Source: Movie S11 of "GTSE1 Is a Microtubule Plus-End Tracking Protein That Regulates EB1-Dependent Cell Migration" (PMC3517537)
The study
The authors study GTSE1, a protein previously seen on interphase microtubule networks, and ask how it associates with microtubules, how this depends on the protein EB1 and on cell-cycle stage, and what GTSE1 does in cell migration.

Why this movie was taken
It is part of a cell-free test of GTSE1 behaviour at defined cell-cycle stages; a companion movie uses interphase extract. Mitotic Xenopus egg extract (cytoplasm, no intact cells) with purified human GTSE1-GFP was flowed over GMPCPP-stabilized microtubule seeds in a chamber and imaged by TIRF microscopy, which shows only fluorescence close to the glass. Cytochalasin D was added to the extract; imaging was at 20°C, within about 3 min of adding extract because the seeds become unstable. Single grey panel, presumably the GFP channel (brighter = more GTSE1-GFP); the channel is not labelled. 146 frames; no clock is printed and the frame interval is not stated. Scale bar 10 µm.

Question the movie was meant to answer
Where is GTSE1-GFP on microtubules in mitotic extract, and does it or does it not follow growing microtubule ends over time?

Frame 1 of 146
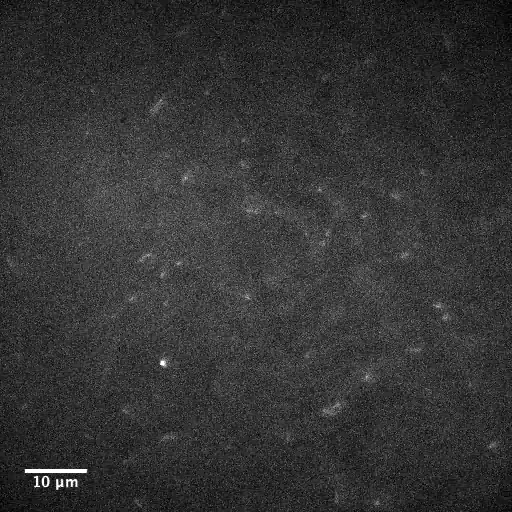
This is a microtubule end-growth assay in cytoplasm without cells. Mitotic *Xenopus* egg extract supplies tubulin, EB1, motors, depolymerases and active mitotic kinases, while GMPCPP seeds, whose tubulin hydrolyses its nucleotide very slowly, provide templates for elongation. Cytochalasin D blocks actin assembly, so actin-driven contraction should not drag the seeds about. EB1 recognises the freshly added tubulin at growing ends and recruits partners, many through short SxIP motifs. The test is whether human GTSE1-GFP rides these ends as moving comets, binds along the lattice, or stays soluble. Mitotic phosphorylation, known to weaken tip tracking or lattice binding of several microtubule-associated proteins, could alter that choice. Mitotic microtubules are also typically short-lived, and the depolymerase MCAK slowly shortens even GMPCPP lattice from both ends (PMC7617936), a possible reason why the seeds last only minutes.

At the start, most GTSE1-GFP appears unbound, giving a diffuse haze. A little is concentrated on scattered rods about 1–4 µm long and on smaller spots, barely above that haze; the rods are probably seeds. A very faint line may already run from a spot above the central seed down to that seed, and others are hinted at, so some seeds may already carry extensions, but one frame cannot establish this. No end is clearly enriched. The single intense dot is probably a protein aggregate. One frame cannot distinguish a growing tip from a short, static seed.

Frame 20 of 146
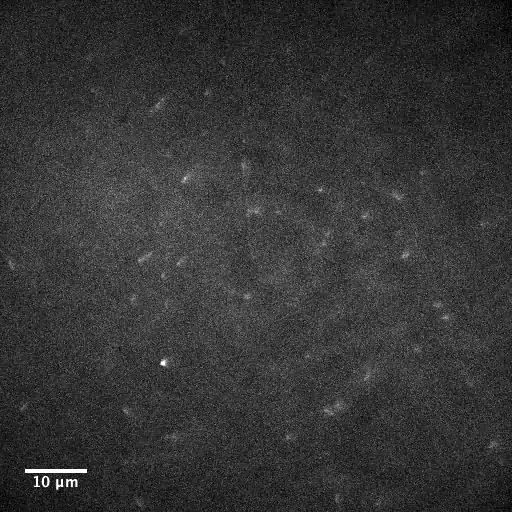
The seeds already carry microtubules, and GTSE1-GFP coats these extensions weakly along their length. Averaged over the interval, faint lines about 3–9 µm long leave some fifteen rods and spots, nearly always from one end only, as expected if plus ends outgrow minus ends. In single frames they sink into the haze and return in the same direction, for example beside the pair right of centre around frames 17–18, so they are probably flexible polymers wavering in the thin illuminated layer.

One extension seems to lengthen. It starts at the seed-like spot above the central seed, ends near the central seed (about 9 µm) until roughly frame 12, and reaches about 14 µm by frames 17–20. Its advancing end is no brighter than its shaft. This could be real growth without a GTSE1 comet, or an existing polymer settling toward the glass.

The seeds stay in place and keep their label, about four times that of the extensions, and the intense dot stays put, as a stuck aggregate would. No enriched spot travels away from any seed. A shortage of polymer is therefore an unlikely reason for the missing comets; weak mitotic recruitment to ends is more likely, although EB1 and tubulin are not shown.

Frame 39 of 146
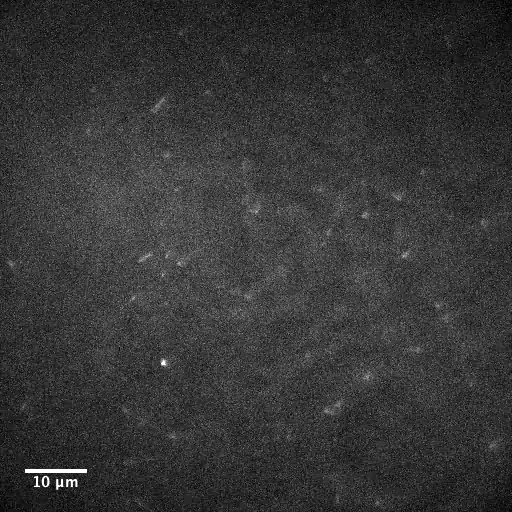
GTSE1-GFP still does not follow growing ends: it stays on fixed seeds and, weakly, along their extensions, and no enriched spot moves steadily outward. The long filament from the spot above the central seed now reaches about 16–17 µm by frames 21–28 and stays near that length. Its label remains roughly even along the shaft, without a bright advancing tip. If this is elongation rather than settling toward the glass, it happened without a comet.

A second filament appears near frame 31 between two spots in the upper-right group about 5 µm apart, and its label then holds at a fairly constant level. Such persistence suggests a microtubule pinned to the glass at both ends, so it cannot swing out of view.

One seed is lost. The labelled rod in the upper-left part of the group keeps full signal through frame 32 and is gone at frame 33, while its neighbours persist. With no shortening or dimming beforehand, detachment from the glass is more likely than depolymerization, since MCAK shortens GMPCPP lattice slowly (PMC7617936); sudden GTSE1 release remains possible. This fits the seed instability expected in this extract.

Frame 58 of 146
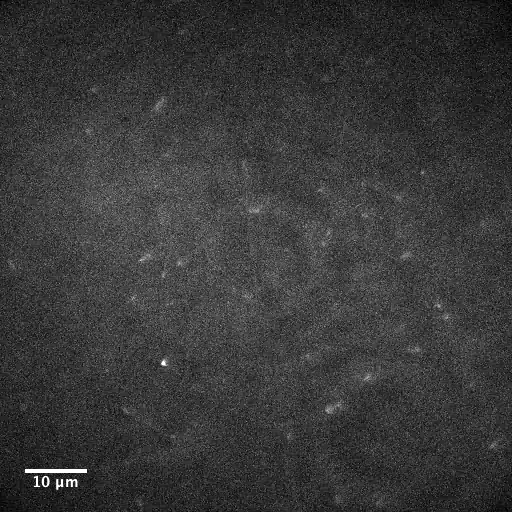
GTSE1-GFP remains on the anchored seeds, along their extensions and in the soluble pool, and no enriched tip advances away from a seed. No seed is clearly lost in this interval, so the earlier disappearance looks like an isolated event rather than the start of general seed breakdown.

The extensions look long-lived rather than newly built. The line beside the pair right of centre around frame 42, and the one leaving a seed in the left-hand cluster at frames 39, 44 and 49, lie where lines were present in the first interval and persist when the whole interval is averaged. Their flicker is therefore better explained by flexible polymer moving in and out of the thin illuminated layer than by repeated growth and collapse. The roughly 16 µm filament passing the central seed and the link between the two upper-right spots also hold.

GTSE1 decorates most of these extensions no more strongly at the tip than along their length. That makes a lack of polymer an unlikely reason for the missing comets, and weak mitotic recruitment more likely, but without a tubulin or EB1 signal it is not certain how many ends are still growing.

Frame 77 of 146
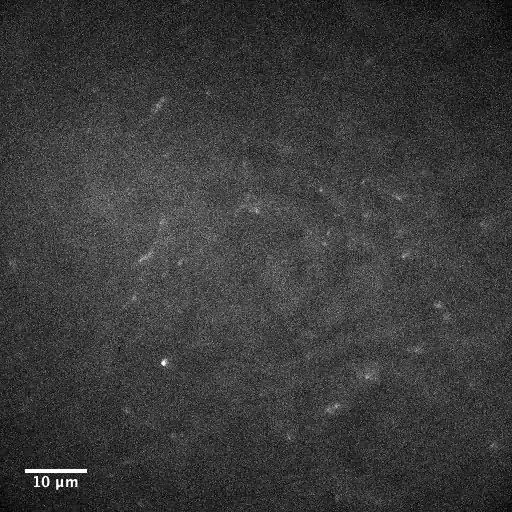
The seeds and their microtubules begin to come loose. The small seed-like spot below the central seed holds full signal through frame 66 and is gone from its place at frame 67, together with its extension. A similarly bright spot lies about 1 µm away at frame 67 and 4 µm away, on a curved filament, at frame 68, and another sits on the long line at frames 71–75. It is probably the same seed, detached and drifting with its microtubule.

That long line runs from beside the central seed toward the left-hand cluster by frame 71 and spans about 15 µm at frame 74, along the direction of an earlier extension from the left-hand cluster; by frame 77 it is gone. Its bright patch moves back toward the cluster and then partly returns, so it is not a comet. Meanwhile the filament passing the central seed loses its outer part by about frame 72. Near that outer end, a faint patch had stayed in place around frames 57–68 without advancing. Shortening or swinging away from the glass could explain both losses.

At frame 77 a bent line joins the left-hand rod to a fixed spot that has been present from the start; the brightness at its outer end is that spot, not a loaded tip. GTSE1 thus labels lattice and seeds, and still does not follow ends.

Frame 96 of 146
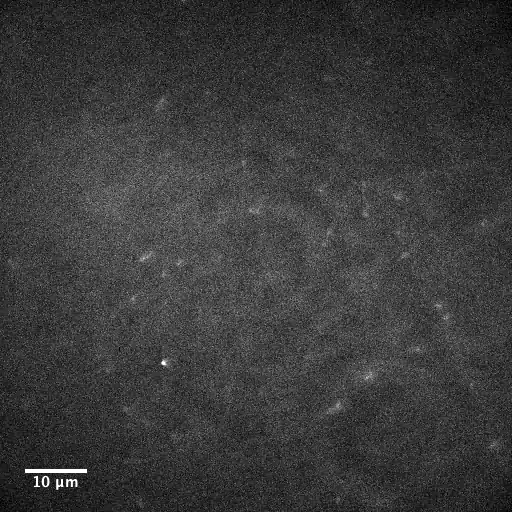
GTSE1-GFP still marks fixed seeds and, weakly, filaments, with no enriched tip moving outward, while seeds and extensions keep dropping out. The fixed spot at the outer end of the bent line is gone at frame 78, and the bent line is no longer visible by frame 80, while the left-hand rod stays labelled. The spot probably detached, taking the microtubule's second attachment with it. The seed-like spot below the lower-right rod is likewise intact through frame 95 and missing from frame 96, again in a single step. MCAK shortens GMPCPP lattice slowly in purified assays (PMC7617936), so detachment seems more likely than depolymerization.

Several extensions have faded too. Those once leaving the left-hand cluster toward the centre are nearly undetectable, and the line above the central seed disappears by about frame 90. Shortening would explain this, as would movement away from the glass.

Other polymer remains. Around frames 89–93 a faint line runs through the lower-right seeds for over 10 µm, brightest at the seeds rather than a free end. The link between the two upper-right spots, conspicuous at frame 96, persists through the interval. A complete lack of polymer therefore still cannot explain the missing comets.

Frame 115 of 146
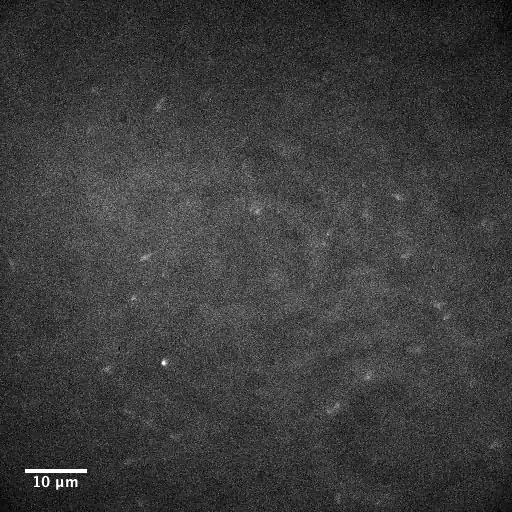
GTSE1-GFP stays confined to anchored seeds, weak filaments and the soluble pool, and no enriched end advances away from a seed. The link between the two upper-right spots is faint in single frames but keeps a steady signal when frames are averaged, so this microtubule has not been lost. The line running to a neighbouring upper-right seed, seen at frame 112, is different: it was steady early in the movie, weakens around frames 96–100 and then returns at intervals. A short line beside the spot above the central seed also returns from about frame 106, along the path of the earlier long filament. These reappearances suit surviving polymers swinging through the illuminated layer, though shortening and regrowth would look similar.

Of the two seed-like spots beside the left-hand rod, the one farther from it is intact through frame 109 and gone at frame 110, while the nearer one remains. Its extension had faded well before, so the seed outlasted its microtubule. The single-step loss suggests detachment, although local GTSE1 release is possible. Most larger seeds survive, so attrition looks piecemeal, and the missing comets are not explained by wholesale loss of nucleating seeds.

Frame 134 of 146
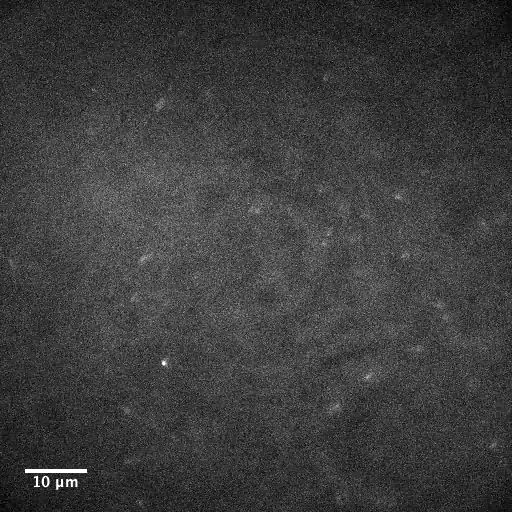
GTSE1-GFP still marks anchored seeds and, weakly, filaments that come and go, while soluble protein keeps up the haze. The most informative filament joins the central seed to the seed-like spot about 7 µm above it. It is visible at frames 117–121, follows the path of the earlier long filament, and is gone by frame 125. The brighter patch at its far end is that fixed spot, labelled since the start, rather than GTSE1 gathered at a growing tip. The recurrence suggests a surviving microtubule entering and leaving the illuminated layer, though regrowth and shortening would look similar. The spot itself dims after about frame 123.

A faint line roughly 10 µm long becomes clear leaving one of the seeds near the right-hand edge, and the link between the two upper-right spots persists. Extract therefore still holds polymer late in the movie, yet no end travels outward carrying extra GTSE1.

The remaining spot beside the left-hand rod and the one left of the intense dot stay in place, flickering close to the haze. No seed is lost in one step here, in contrast to the previous two intervals.

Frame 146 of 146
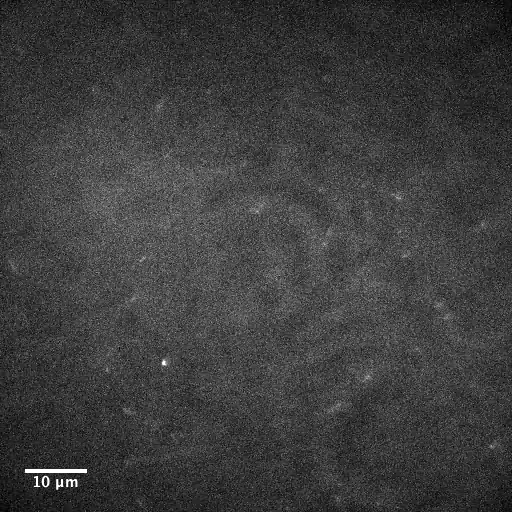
GTSE1-GFP ends the movie as it began: mostly soluble, weakly bound to anchored seeds and a few extensions, and without any enriched end travelling outward. The line below and left of the intense dot at frame 146 is an extension about 6–8 µm long from a faint seed, present since the first interval, so some seed-attached microtubules survive to the end.

The last spot beside the left-hand rod is visible through frame 135 and gone from frame 136, the sixth single-step loss in the movie. The rod itself is weaker at frame 146, but it has flickered throughout, so release or shortening is not shown. The spot left of the intense dot persists.

Overall, mitotic extract permits weak lattice binding without detectable tip tracking. Many extensions have faded since the start, through shortening, loss of seeds or movement away from the glass. In the interphase companion, the same protein forms many travelling comets and extensive arrays build up, so failure of GTSE1-GFP itself is an unlikely cause. Mitotic phosphorylation weakening the interaction with EB1 or the lattice is plausible, but this movie does not test it, and a direct end marker is still needed to rule out few growing ends.

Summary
Mitotic *Xenopus* extract supplies tubulin, motors, depolymerases and active kinases, while GMPCPP seeds provide templates for microtubule growth. EB1 would normally mark growing ends and recruit partners, so the assay asks whether GTSE1-GFP joins them. No clock or interval is given, so times are frame numbers.

Throughout frames 1–146, most GTSE1-GFP stayed soluble, with label on fixed rods and spots, probably seeds. Already in frames 1–20, averaging reveals weakly labelled extensions on some fifteen seeds, nearly always at one end. The longest reached about 9 µm at first and 16–17 µm by frames 21–28. Another linked two upper-right spots from about frame 31 to the end.

Polymer and seeds were then lost piecemeal. Six seeds or seed-like spots vanished in a single frame step (at frames 33, 67, 78, 96, 110 and 136), more like detachment than gradual depolymerization. Several extensions faded from about frame 70, although some persisted. Most larger rods remained.

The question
The movie answers largely. In mitotic extract, GTSE1-GFP binds presumed seeds and, about four times more weakly, the extensions grown from them (measured in frames 1–20). No enriched end advanced steadily. Automated tracking found no directed moving spot here, against several hundred with GTSE1-GFP in the interphase companion. Bright patches on filaments were fixed spots, stayed in place, or were probably a drifting seed (frames 67–75). The one filament that seemed to lengthen, around frames 12–28, had no brighter tip.

The negative result has limits. Artificial comets as bright as seeds were recovered when added to this movie, but most at 70% of that brightness were missed and none at half was found, so weak tracking remains possible. Tubulin and EB1 are not shown, and lengthening cannot be separated from settling toward the glass. In interphase extract given cyclin B, EB1-GFP still forms moving comets, so a mitotic state need not abolish growing ends, but that is a different preparation. Mitotic phosphorylation is a plausible cause, not tested here.

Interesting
1. GTSE1-GFP labels presumed seeds about four times more strongly than their extensions. In a purified assay, EB1 likewise prefers GMPCPP over GDP lattice about fivefold, a preference lost at higher salt (PMC2761489), so GTSE1 might follow EB1 or share its preference; seeds may also simply be bundled or closer to the glass. The difference is clear, its cause uncertain. Purified GTSE1 on surface-attached GMPCPP and GDP microtubules, with and without EB1, would test this.

2. Seeds disappear at full brightness in one frame, and a similarly bright spot appears nearby on a filament after the frame 67 loss. This suggests that seeds come off the glass, perhaps pulled by their microtubules or by motors. Confidence is high in the abrupt losses, moderate in detachment. Labelled seeds imaged with and without motor or depolymerase inhibition would separate these causes.

3. Extensions fade over the movie in mitotic extract, whereas arrays accumulate in the interphase companion. This could reflect more frequent catastrophe in mitosis, or drift away from the glass. Confidence in the fading is good, in its cause low. Labelled tubulin and a measured frame interval would give catastrophe and shortening rates.

